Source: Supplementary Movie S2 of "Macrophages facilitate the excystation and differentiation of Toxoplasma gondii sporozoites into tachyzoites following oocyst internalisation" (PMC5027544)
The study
The authors put oocysts of the parasite Toxoplasma gondii (the tough-walled stage shed in cat faeces) together with RAW 264.7 mouse macrophage-like cells, and study how the cells and oocysts interact, using live imaging, micropipettes, fixed-cell staining and electron microscopy.

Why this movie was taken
It is part of the basic description of early encounters between untreated macrophages and native (not bleach-treated) oocysts of the Me49 strain. Oocysts were added at about 1:1 to macrophages in a glass-bottom dish at 37 °C. Single panel, transmitted light (phase contrast), 20x objective, no fluorescent marker. Oocysts are ovoid, about 11 × 13 µm; sporulated ones contain two sporocysts (6 × 8 µm). The yellow arrowhead was added by the authors to point out oocysts they follow. One frame every 2 min; the printed clock counts from oocyst addition and runs from 16 to 68 min. By 16 min most oocysts had settled into the macrophages' focal plane. Scale bar 10 µm.

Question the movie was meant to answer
What happens, over time, between the macrophages and the marked oocysts?

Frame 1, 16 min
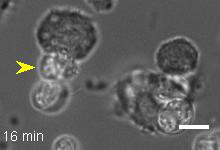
Two partners meet here. RAW 264.7 cells are macrophage-like phagocytes that use actin to push out membrane, grip particles and engulf them. The *Toxoplasma* oocyst is a non-motile package whose tough bilayered wall protects sporocysts, each known to hold four infective sporozoites. At 11 × 13 µm it is not far short of a rounded macrophage in size, so engulfing one would demand a great deal of membrane and cytoskeletal work. The experiment asks whether macrophages ignore, hold, move or internalise such a target, and whether its wall survives.

At 16 min, contact is already established. The marked oocyst, its contents granular and refractile, abuts a large, rounded macrophage about 20 µm across, whose smooth outline shows no obvious cup around it. A second oocyst touches the marked one on its far side, with its wall and an eccentric internal mass clearly visible. Nearby, a more spread macrophage with phase-bright, vacuole-like areas and an irregular margin overlaps a sporulated oocyst, recognisable by its two sporocysts, while a rounded cell adjoins them. That cell looks the more active, perhaps ruffling, but in a single transmitted-light plane overlap cannot be told from uptake. I would call both oocysts contacted, with internalisation unproven.

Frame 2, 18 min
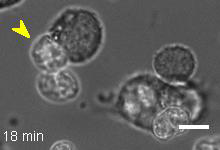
The macrophage is holding the marked oocyst and shifting it within two minutes. Oocysts cannot move themselves, yet this one has travelled roughly 5 µm around the macrophage's side, and the second oocyst has followed and turned, still stuck to it. Its two sporocysts now lie side by side, so the eccentric mass I noted at 16 min was probably sporocysts seen from another angle. The macrophage has also changed shape, with bright granules gathered beside the marked oocyst. Adhesion plus actin-driven pulling or rolling is the likeliest cause; passive rolling could contribute, though linked travel suggests real adhesion. The marked oocyst's outer outline remains clear, with no visible cup closing over it, so this looks like capture rather than completed uptake.

The other macrophage has rounded its margin and shows a curved bright edge beyond its oocyst, possibly a ruffle. Its oocyst shifted only slightly, and overlap still cannot be distinguished from engulfment.

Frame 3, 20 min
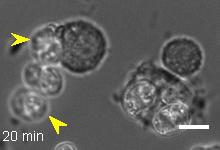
The macrophage keeps its grip on the first marked oocyst and now shows small, curled membrane folds where the two meet, extending a short way over the oocyst's shoulder. These are probably actin-driven ruffles exploring the wall, perhaps the start of a phagocytic cup, but most of the oocyst still lies outside the macrophage's dark body. The oocyst has again shifted around the macrophage's side, with the second oocyst following.

A third oocyst, also marked now, has joined the chain by touching the second. It has no motility and no visible macrophage contact, so it probably settled or drifted in and stuck wall to wall; one macrophage may therefore be tethering a cluster through a single contact.

The other macrophage's bright areas have sharpened into paired, sporocyst-like bodies, so what I called vacuole-like was probably a second oocyst out of focus. It thus appears associated with two oocysts; its margin is irregular again, but uptake remains unproven.

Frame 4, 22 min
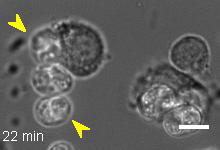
The macrophage is probably moving from capture towards uptake of the first marked oocyst. The two now share an almost continuous outer contour, and the curled folds at their junction have given way to a dense, granular knot. This would fit a thin, actin-driven sheet of membrane spreading over the wall, although merged phase halos could also smooth the outline, and closure is not shown.

The second oocyst has moved about 3 µm and now lies along the macrophage's flank with a broad contact. That revises my single-tether idea: the macrophage appears to hold two oocysts directly. The third has swung about 8 µm beneath the second, still attached and showing two sporocysts, but without touching the macrophage. Pulling on the second could swing the third, though fluid movement may help.

The other macrophage's body now arches around one side of its two oocysts, which have drawn closer together. Its rounded neighbour has lost its circular outline where they meet, perhaps starting to spread.

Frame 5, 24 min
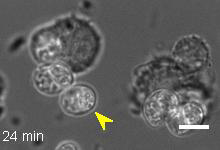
The macrophage has probably wrapped the first marked oocyst. The cleft and dense knot between them have gone, leaving a single pear-shaped outline of about 285 µm², roughly what the macrophage and oocyst covered side by side two minutes earlier. This strengthens the uptake reading: an actin-driven cup appears to have gone from exploratory folds to near or full enclosure in about 4 min, fast for so large a target. The authors' arrowhead has also left this oocyst. The thin dark edge around its granular contents helps less, because the second oocyst, clearly outside, has an edge nearly as dark, while the macrophage's own free margin is much darker. One focal plane cannot prove that the membrane has sealed.

The second oocyst stays pressed against the macrophage, with its own wall distinct, so it remains captured rather than engulfed. The third has swung about 9 µm around the second, turned, and now lies only a few micrometres from the macrophage's edge. The still-attached second oocyst barely moved, so membrane tethers too fine to resolve might be pulling the third, or it may simply be rolling.

The other macrophage's oocysts now protrude more, with clearer walls, arguing against completed uptake there. Its neighbour's margin has roughened, consistent with ruffling.

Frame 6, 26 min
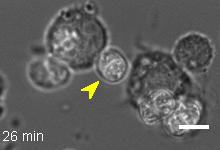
The macrophage now appears to have drawn the first marked oocyst into its body. The bulge that made the pair pear-shaped has gone, leaving a nearly round cell about 20 µm across with the oocyst's bright granular contents inside its dark rim. Such recoil would fit cortical actomyosin tension rounding the cell after a cup closes, so engulfment is now likely, although the oocyst lying above or below the cell remains possible.

The third oocyst has left the second and travelled about 16 µm to press against the macrophage's opposite flank, where its wall stays distinct: it is captured, not engulfed. A fine membrane tether might have reeled it in, but none is visible, and rolling or local flow could have contributed. The second oocyst remains attached but has blurred, probably tilting or lifting out of focus.

The other macrophage has become more compact, with its oocysts still protruding at one pole. Its neighbour is smooth and round again, so its suspected spreading was transient.

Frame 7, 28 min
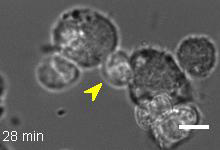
The macrophage is carrying its captured oocysts with it. The cell and its second and third oocysts have moved together by about 2-3 µm towards the other macrophage, while cells at the field edge stayed put, so stage drift is unlikely. That supports firm adhesion to both walls. With no obvious leading lamella, the cell may be rolling or being pulled rather than crawling.

The third, marked oocyst now touches both macrophages, so two phagocytes may compete for it. Its wall still protrudes and its contents have blurred, suggesting a tilt or focus change rather than uptake. The second keeps a sharp boundary against the macrophage and shows the line between its sporocysts again, so it remains outside. The bright contents inside the macrophage persist without a resolved wall, leaving my engulfment reading for the first oocyst likely but unproven.

The other macrophage has become longer and more tapered. The outermost body it holds, ending in a dark-edged point, is now nearly 20 µm long, too large for one 11 × 13 µm oocyst. Thin cytoplasm drawn around the oocyst is one explanation; a further oocyst overlapping it is another.

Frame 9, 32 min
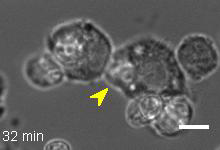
The other macrophage is gaining the contested third oocyst, spreading around it over about 4 min. At 28 min the oocyst's wall bulged clear of the cell; by 30 min macrophage margin was creeping along its flank, and now dark cytoplasm lies on both sides of its bright contents within one continuous, tapering outline. Actin-driven cup extension is the probable cause, although a cell flattening over or under the oocyst would look similar. The cup does not look complete: at the tip of the taper, the oocyst's contents still reach the first macrophage, with no dark cytoplasm visible between them. The second macrophage has also broadened, revealing a smooth round zone that is probably its nucleus.

That same cell's two earlier oocysts still protrude with clear walls. The pointed tip beyond them has retracted, yet a dark rim still follows their far side, so partial wrapping there stays open. Contact alone does not dictate uptake.

In the first macrophage, the bright contents now sit farther inside and show ring-like detail, which supports internalisation. Its second oocyst has moved about 4 µm but remains attached outside.

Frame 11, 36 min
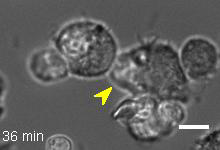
The macrophage that is wrapping the contested oocyst now appears to be attacking its two other oocysts as well. Membrane had probably reached their far side by 34 min, when a small frilly projection, unlike the smooth oocyst wall, stuck out there. By 36 min the nearer oocyst's rounded outline has been replaced by a sharp, folded edge with a dark wedge beneath it. An actin-driven ruffle sweeping over the oocysts is the likeliest explanation: the wedge is as dark as macrophage cytoplasm, and oocysts are described as very rigid compared with other biological particles (PMC7248298). I cannot fully exclude a wall that has buckled. The pair has shifted, and a thicker dark rim curves around its far side, which fits wrapping. Neither oocyst is clearly enclosed.

The same macrophage has put out fine, filopodium-like projections on its opposite margin. A dark band borders the flank of the marked oocyst's contents, but their tip still meets the first macrophage directly, so that cup may yet be open.

The first macrophage has shifted about 2 µm with its bright internal contents and its external oocyst, which stays attached but not engulfed.

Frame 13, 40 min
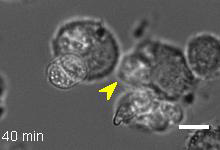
The first macrophage has shifted its external oocyst from its flank to a position overlapping the cell body. The oocyst was still side by side with it at 38 min, then moved about 5 µm by 40 min while the cell stayed put. Actin-driven pulling is probable, though rolling is possible. Both sporocysts and an unbroken wall are sharp while the macrophage is softer, so the oocyst probably lies above or below the cell: overlap here is not uptake. That also cautions my reading of the other two, although the first oocyst's bright contents remain inside this macrophage's rim.

The second macrophage retracted its filopodium-like projections by 38 min and keeps the marked oocyst's contents, though the dark band beside them has faded, so its cup is not shown to be closed. Its two other oocysts are now crowded into one irregular mass. The fold has lasted and become a thin, sharp hook; a roughly 6 µm sporocyst-like body appeared beside it at 38 min. A ruffle held against the oocyst remains the better reading, because a rigid wall should not crease so readily, but the hook is too sharp and long-lived to settle it. No sporocyst release is visible.

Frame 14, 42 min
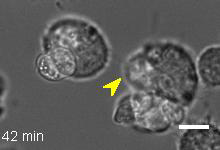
The two macrophages have parted, and the marked oocyst has gone with the second one. Its bright contents stayed within that cell's outline as a gap of about 6 µm opened, while cells at the opposite field edge stayed put. The second macrophage therefore holds it firmly, which supports its winning the contest. The side just freed from the first macrophage bulges behind only a thin, pale margin, so cytoplasm has probably not yet closed thickly over it there. That cell has also rounded from an angular shape, perhaps as its cortex contracts, and now shows several ring-like bodies that could be vacuoles or macropinosomes.

The first macrophage moved about 3 µm away with its overlapping oocyst, so that contact is adhesive. The oocyst has turned slightly, but its wall remains sharp and partly beyond the cell's edge: still captured, not engulfed.

Beside the second macrophage's two other oocysts, the thin hook has opened into a smooth, dark, granular lobe about as dark as the macrophage's cytoplasm. A macrophage protrusion would explain this rapid change, though a deformed oocyst remains possible. No sporocyst is seen escaping.

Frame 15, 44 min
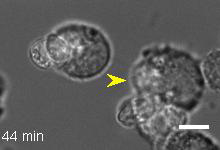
A new macrophage has joined the contest. The granular cell at the field edge has moved about 5 µm and now presses against the second macrophage's two outer oocysts. The oocysts' far border, a thick curved rim at 42 min, has been drawn into a slanted edge reaching toward the newcomer. Adhesion and pulling between the cells is probable, though the newcomer may simply overlap the cluster. The lobe beside them has shrunk again around a sharp curved line; this back-and-forth within 2 min fits protrusive membrane better than a rigid wall, and no sporocyst is released.

The second macrophage keeps the marked oocyst's contents, and a dark band now lies between them and the margin that was pale at 42 min. Cytoplasm is probably closing over the side exposed when the cells parted, so uptake looks closer to complete. Its ring-like bodies have faded, so they may have been transient or focus-dependent, while small knobs suggest ruffling or blebbing.

The first macrophage has swung its oocyst about 5 µm around its edge. A dark margin now outlines the inner sporocyst while the other protrudes, perhaps a half-formed cup, but possibly only overlap.

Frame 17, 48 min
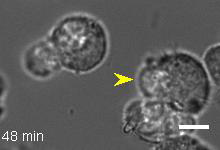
The first macrophage still holds its external oocyst without engulfing it. By 46 min the oocyst had moved off the cell body to sit beside it, its outline complete and one sporocyst sharp. By 48 min it had swung about 3 µm along the flank as the macrophage shifted the other way, so the pair pivots on a persistent adhesion. The "half-formed cup" I suggested at 44 min was therefore probably overlap. The oocyst's blur suggests it is tilting or lifting. The bright, vacuole-like contents stay within the rounded macrophage, supporting uptake of the first oocyst.

The second macrophage moves about 2.5 µm and carries the marked oocyst's contents behind a dark rim that had become continuous by 46 min, on the side that was pale at 42 min. That favours internalisation, although external oocysts can also show a dark edge when out of focus. Its outer oocysts travel too. The lobe beside them narrowed to a point at 46 min, then rounded, with a thin looped fold at its tip. Such quick remodelling suits a macrophage ruffle, but the fold's sharpness leaves a creased wall possible. The newcomer's edge has drawn back slightly, and the cluster's slanted border has rounded, perhaps as pulling eased.

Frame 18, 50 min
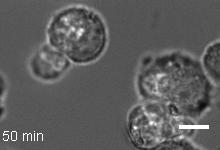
The second macrophage has probably completed uptake of the contested oocyst. A thick dark band now separates its contents from the free margin, where only a pale edge stood at 42 min, and two rounded, sporocyst-sized bodies lie side by side behind it. The authors' arrowhead has also gone. The oocyst's contents therefore seem to be inside with both sporocysts still together, though one plane cannot prove closure. That macrophage's opposite margin has become uneven and knobbly, probably because ruffles or small blebs are forming.

The first macrophage is turning around its captured oocyst again, and their contact has narrowed. The cell moved about 3 µm and the oocyst swung a similar distance along its flank. A sharp cleft now separates their outlines where their contents had blended at 48 min, so this oocyst remains held outside. The brightest internal granules travelled with the cell, which fits the first oocyst having been taken up.

The lobe beside the outer oocysts has merged with the adjoining mass into a rounded, thinly outlined body about 11 × 14 µm, close to oocyst size, and the looped fold now lies within that outline. Macrophage membrane closing over an oocyst would explain this; an indented wall springing back is less likely if the wall is rigid. No sporocyst is seen escaping.

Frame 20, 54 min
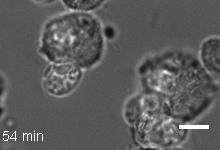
The first macrophage has swung its external oocyst about 7 µm around its edge and replaced the narrow contact with a flat seam about 10 µm wide. Most of this came after 52 min, when bright folds appeared at the junction. By 54 min the macrophage had become more angular, with a dark, pointed corner beside the seam. Actin-driven spreading onto the wall would explain this and could be a new attempt at uptake, but the oocyst's sharp, complete outline still lies outside. Another macrophage has arrived to press against the opposite side of this cell.

The second macrophage keeps the marked oocyst's contents inside while its free margin ruffles more strongly. The outer cluster has split again into a smooth lobe beside a ring-like, sporocyst-sized body, and a creased mass. The body that looked rounded at 50 min was therefore not a stable, closed enclosure; oocysts sliding past each other under moving ruffles would fit best. The newcomer there has largely withdrawn, and no sporocyst is seen free.

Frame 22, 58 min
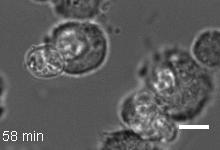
The first macrophage has abandoned its hold along the flat seam and swung the external oocyst about 8 µm around its flank, almost all of it after 56 min. The dark corner I read at 54 min as a new attempt at uptake has largely disappeared as the cell rounded, so that attempt, if it was one, stalled. The oocyst's wall is sharp and complete even where it overlaps the cell: tethered, not engulfed.

Inside the same macrophage, the bright contents now form a rounded body about 10-11 µm across, edged by dark cytoplasm. This near-oocyst size strongly supports uptake of the first oocyst, probably in a phagosome, although one focal plane cannot prove closure.

In the second macrophage, the marked oocyst's contents have sharpened into a compact, roughly 7 µm body, perhaps one sporocyst coming into focus. Its outer cluster has again changed shape as the newcomer returned, ruffled edge first, to press against it; its wrapping remains unresolved.

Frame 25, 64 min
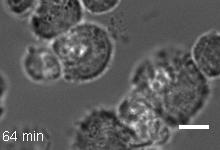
The first macrophage still has its external oocyst beside it but has lost ground. By 60 min the oocyst had slipped off the cell body and blurred, probably tilting or changing height; a flat seam at 62 min then gave way to a clear cleft. With its line between sporocysts still visible, it remains outside, and adhesion may be weakening. Another macrophage has pushed about 7 µm along this cell, flattening their shared border and nearing the oocyst. Inside the first macrophage, the near-oocyst-sized body of 58 min has lost its outline, so I rated that evidence too strongly; defocus or rearranged contents could explain it.

The second macrophage has spread darker cytoplasm past the marked oocyst's contents, placing them deeper and supporting uptake. The newcomer has advanced about 7 µm, ruffled edge first, and its dark margin now curves along the outer cluster. Two macrophages probably grip and squeeze these oocysts together, perhaps competing to engulf them. No sporocyst is visibly freed.

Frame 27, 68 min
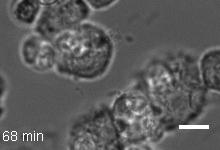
The first macrophage has renewed its grip on the external oocyst, which swung about 4 µm back along its flank; the cleft seen at 64 min closed into a broad contact where their edges now blend. So I was too quick to suggest weakening adhesion. The neighbouring macrophage also reached this oocyst, probably giving it two holders, yet both sporocysts still protrude. Inside the first macrophage, a near-oocyst-sized curved outline again surrounds the bright contents. Its return fits an internalised oocyst drifting in and out of focus, without proving closure.

In the second macrophage, the dark cytoplasm beyond the marked oocyst's contents has thinned or left focus, weakening that 64 min evidence. A curved inner border now gives these contents a roughly 10 µm rounded outline, still consistent with uptake. The newcomer has lost the margin curving beneath the outer cluster and meets it along a straighter boundary, so its advance probably stalled. One cluster body has rounded to about 11 µm; no sporocyst is visibly freed.

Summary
Macrophages probably use surface adhesion and actin-driven membrane movement to catch, turn and sometimes engulf non-motile, thick-walled oocysts; in other experiments blocking actin polymerisation left oocysts stuck outside RAW cells (PMC7248298). At 16 min, a rounded macrophage already touched the first marked oocyst. Small folds appeared over it at 20 min; by 24 min the two shared one outline, and by 26 min the cell was nearly round again but covered about 290 instead of 200 µm², so uptake is likely. The second oocyst stayed attached to this cell from about 22 to 68 min, pivoting around it without visible engulfment. The third, marked oocyst reached this macrophage by 26 min and touched a second macrophage by 28 min. That cell spread along its sides by 32 min and kept it when the two parted at 42 min, but cytoplasm seemed to close over its exposed side only at 44-50 min. The second macrophage's two other oocysts remained in a shape-changing cluster, which a newcomer contacted repeatedly from 44 min. No sporocyst or sporozoite was seen escaping.

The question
The movie answers the question partly. It clearly shows persistent contact and displacement of oocysts with macrophages, best supported by joint movement at 28 and 42 min. Both marked oocysts were probably internalised, one by each macrophage: the first around 20-26 min, the third more slowly, from about 30 to 44-50 min. The authors mark oocysts until they judge them internalised, and their arrowheads leave the first after 22 min and the third after 48 min, which agrees. Dark rims alone are weak evidence, because the clearly external second oocyst often shows one too, and the 40 min overlap shows how misleading a single plane can be. The second oocyst shows that prolonged contact need not end in uptake. The movie does not show whether oocyst walls break inside cells or what becomes of the sporozoites.

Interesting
First, one macrophage probably took up one oocyst within minutes yet held another outside for over 40 min. The oocysts may differ in surface or orientation, or its membrane reserve may be spent; the last is not a general limit, since in a companion movie one macrophage apparently took in two oocysts while two more stayed attached. The difference is fairly secure, the cause a guess. Adding labelled oocysts sequentially, with a membrane dye and confocal z-stacks, would test it.

Second, the third oocyst touched two macrophages, and one apparently engulfed it over roughly 16-22 min of contact, within the fast range measured elsewhere (PMC7248298). Spreading over the oocyst may decide such contests, but not always: in a companion movie two macrophages held one oocyst for about 50 min with neither engulfing it. I am fairly confident of who kept the oocyst; one case cannot show a rule. Differently labelled macrophages with an actin reporter, with and without actin inhibition, would test it.

Third, the outer cluster folded, opened and rounded (36-68 min). Oocysts are described as very rigid (PMC7248298), and the changing lobe was about as dark as macrophage cytoplasm, so ruffles or repeated, failed cups over the oocysts are the likelier cause than a bending wall. Confidence is low. Imaging wall autofluorescence with a membrane dye would separate these, and micropipette compression would test the wall.

